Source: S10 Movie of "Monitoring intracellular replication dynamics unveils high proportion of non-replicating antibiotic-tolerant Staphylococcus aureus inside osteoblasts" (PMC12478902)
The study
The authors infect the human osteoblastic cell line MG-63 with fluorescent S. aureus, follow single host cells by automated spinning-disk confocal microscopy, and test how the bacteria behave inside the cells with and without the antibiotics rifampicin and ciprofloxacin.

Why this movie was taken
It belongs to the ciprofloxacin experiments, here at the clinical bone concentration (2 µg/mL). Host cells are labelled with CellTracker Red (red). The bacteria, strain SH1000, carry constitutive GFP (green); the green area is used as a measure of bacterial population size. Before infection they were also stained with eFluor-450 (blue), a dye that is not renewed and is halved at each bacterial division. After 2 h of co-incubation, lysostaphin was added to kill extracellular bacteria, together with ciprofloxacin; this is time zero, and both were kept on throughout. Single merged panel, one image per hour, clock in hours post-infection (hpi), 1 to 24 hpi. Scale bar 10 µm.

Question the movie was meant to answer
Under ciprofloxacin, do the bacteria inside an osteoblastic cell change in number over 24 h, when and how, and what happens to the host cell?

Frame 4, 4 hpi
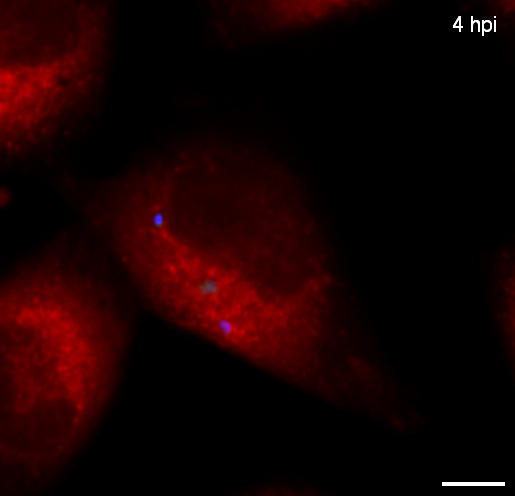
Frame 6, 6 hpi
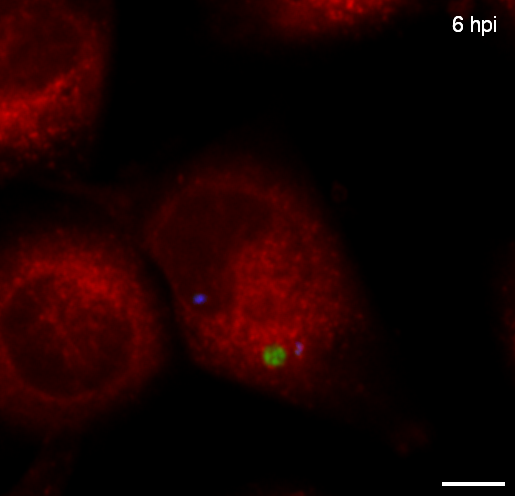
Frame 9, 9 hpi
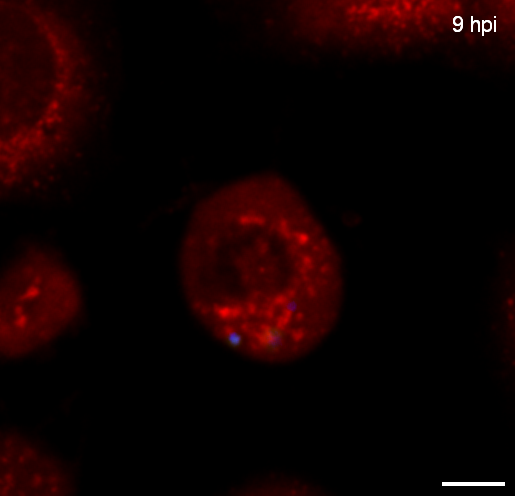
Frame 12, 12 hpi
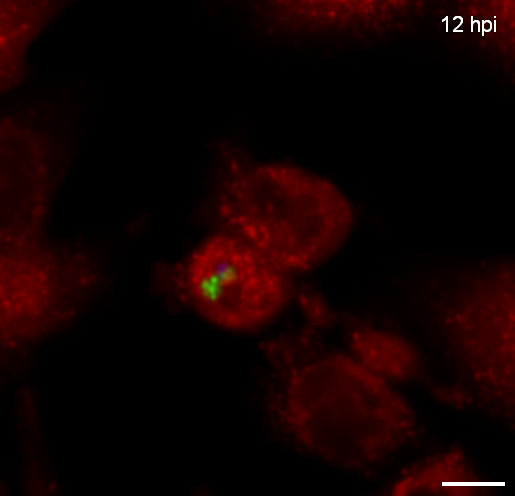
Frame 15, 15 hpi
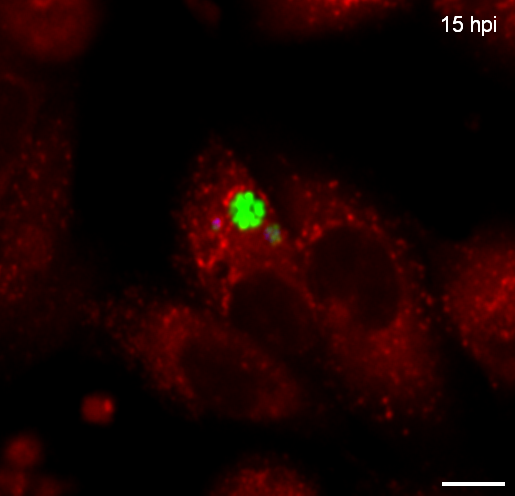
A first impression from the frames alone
Three founders in one cytoplasm have three fates under the same ciprofloxacin exposure: multiplication, brief division then stall, and near-stasis. Seen: one founder loses eFluor and becomes a growing GFP colony from 4-6 hpi. A second body becomes a few GFP lobes by 15 hpi and then gains nothing. The third remains a small eFluor-retaining body to 24 hpi. Inference: drug entry into the host as a whole cannot explain the difference, so compartment pH, local drug access or the bacterium's prior state must matter. Known: ciprofloxacin is weaker at acidic pH. Identities across the rounded mitotic stage are not certain.

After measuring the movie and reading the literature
Bacteria sharing one bone cell behave differently
In one bone cell under ciprofloxacin, bacteria that entered as three small bodies ended as a large stopped colony, a small stopped clump and one nearly unchanged body, but mixed fates like this also occur without the drug.

What could not be tested comes first. There is one ciprofloxacin-treated host, no drug-free partner, no pH, drug or vacuole marker, and the bacteria cannot be followed one by one while the host divides. Cause is therefore open.

What is seen in this one cell is real. Three dye-bright bodies lie in one osteoblast at 1-3 hpi. Between 3 and 6 h one loses its eFluor and its GFP climbs to 45k by 7 h. The host rounds and divides, and one daughter holds a colony, a lobed clump and a compact dye-retaining body. From 13 to 24 h the clump is flat at 15.0k; the compact body stays near 2.9k from 14 h. In all 11 late frames the clump exceeds the compact body at least 3.4-fold and the colony exceeds the clump at least 11-fold.

Several measurements cut against the first reader. The colony also stops: GFP falls from 16 h while its cocci spread, with clipping as a caveat. The clump reached its plateau by 12-13 h, earlier than the colony, so the stops were not synchronous. Just before mitosis the early grower dims, looks lobed and gains blue, so it may have become the clump while another founder made the late colony. I give that about 30%. The third body's dye fell, but a neighbour's body shows that dye readings vary threefold with focus.

The comparison without ciprofloxacin is decisive for the broader claim. Founders in one host diverged in 4 of 5 movies, though not in S2. In untreated SH1000 (S3) one founder went from 9k to 717k in five hours while two companions kept dye to 18 h. That founder was already low in dye at 1 h, which points to prior state. In S7 (BJI019) one small body stopped for good and another paused for about five hours before growing, so even the stalled clump has partial counterparts without drug.

The reader is right that average drug entry into a host cannot alone separate founders in it. Compartment pH or local access is a possibility, not a finding. Ciprofloxacin probably favours arrest: the authors count none in control SH1000 and about 26% of fast phases at 2 µg/mL, with bulk drug below MIC by 6 h.

The paper shows this cell in Fig 6E, pools it in Fig 6F, and counts mixed fates in 63.7% of untreated fast-replicative cells. Similar fates are known across endothelial cells (PMC5515828). What remains is one uncounted example: a new case of a known kind.

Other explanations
1. Swapped identity across mitosis: the early grower C arrests as the clump, and L starts late and makes the large colony. For: C's GFP fall, lobed shape and blue rise at 8-9 h, and the flat 6-12 h stretch in Fig 6F. Against: the cell is rounding and going out of focus, which also dims C; the clump's blue at 12-15 h (6.5-8.5k) exceeds what C had kept at 6-7 h (0.2-0.6k). About 30%. L and R exchanged: about 15%. Neither removes the three end states.
2. Compartment pH or local ciprofloxacin access is the main cause. For: the colony sits in a round dark space, and the authors suggest vacuolar localisation. Against: mixed fates without drug in 4 of 5 movies; nothing measured. About 10%.
3. Prior state or number of cocci at entry. For: the S3 replicator was already low in dye at 1 h; founders here differ in dye (14-30k). Against: single cells, uncalibrated dye. About 40%; overlaps with the best explanation.
4. Focus or display artefact creates the differences. Against: ratios of at least 3.4 and at least 11 in all 11 late frames. Below 5% for the end states; substantial for dye changes and for 8-11 h.
5. Clump shed from the colony. For: they touch at 11-12 h. Against: clump blue is 6.5-8.5k at 12-15 h when the colony's own is about zero. About 7%.
6. Different hosts. Against: one outline at 1-8 h and one daughter at 13-24 h. Below 5%; no z-stack.

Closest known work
NEAREST: PMC12478902 (source, opened). Same cell; reports mixed replicating and non-replicating bacteria in one host without drug, and arrest with ciprofloxacin. Left as new: only that one ciprofloxacin cell also holds a small stalled clump and a near-static body, 1 of 1 cell.

PMC5515828 (opened, keyword passages). USA300 in endothelial cells: lysis after growth, transient multiplication then control, or non-replicating persistence. The same three kinds of fate, described across host cells, no ciprofloxacin.

PMC7198484 (opened, keyword passages). SH1000 persisters in J774 macrophages; moxifloxacin among the drugs at 50x MIC; uniform non-dividing survivors. No hour-by-hour founder fates in one host in the passages read.

PMC8865412 (opened, keyword passages). Variable dormancy depth linked to host ROS, with oxacillin.

Not opened (abstract openings only): PMC12333996, a subset in macrophage phagolysosomes begins to proliferate; PMC13600698, entry pathway affects intracellular fate.

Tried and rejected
- Individual tracking through 10-12 h: failed.
- A near-synchronous stop of clump and colony: tested and rejected; clump flat from 12-13 h, colony from 16 h.
- Dye loss as proof of division in the third body: rejected on the neighbour body.
- Colony area as continued growth to 22 h: rejected; integrated GFP falls from 16 h (clipping caveat).
- Drug needed for divergence: rejected; 4 of 5 no-ciprofloxacin movies.
- Small-size stall specific to ciprofloxacin: not upheld; S7 has one small arrest (40-58k, 17-24 h) and one 5 h pause that resumed, in a strain already known to arrest.
- Within- versus between-host variance with and without drug: cannot be run with one treated cell.
- Literature test of ciprofloxacin and vacuolar acidity here: none found.

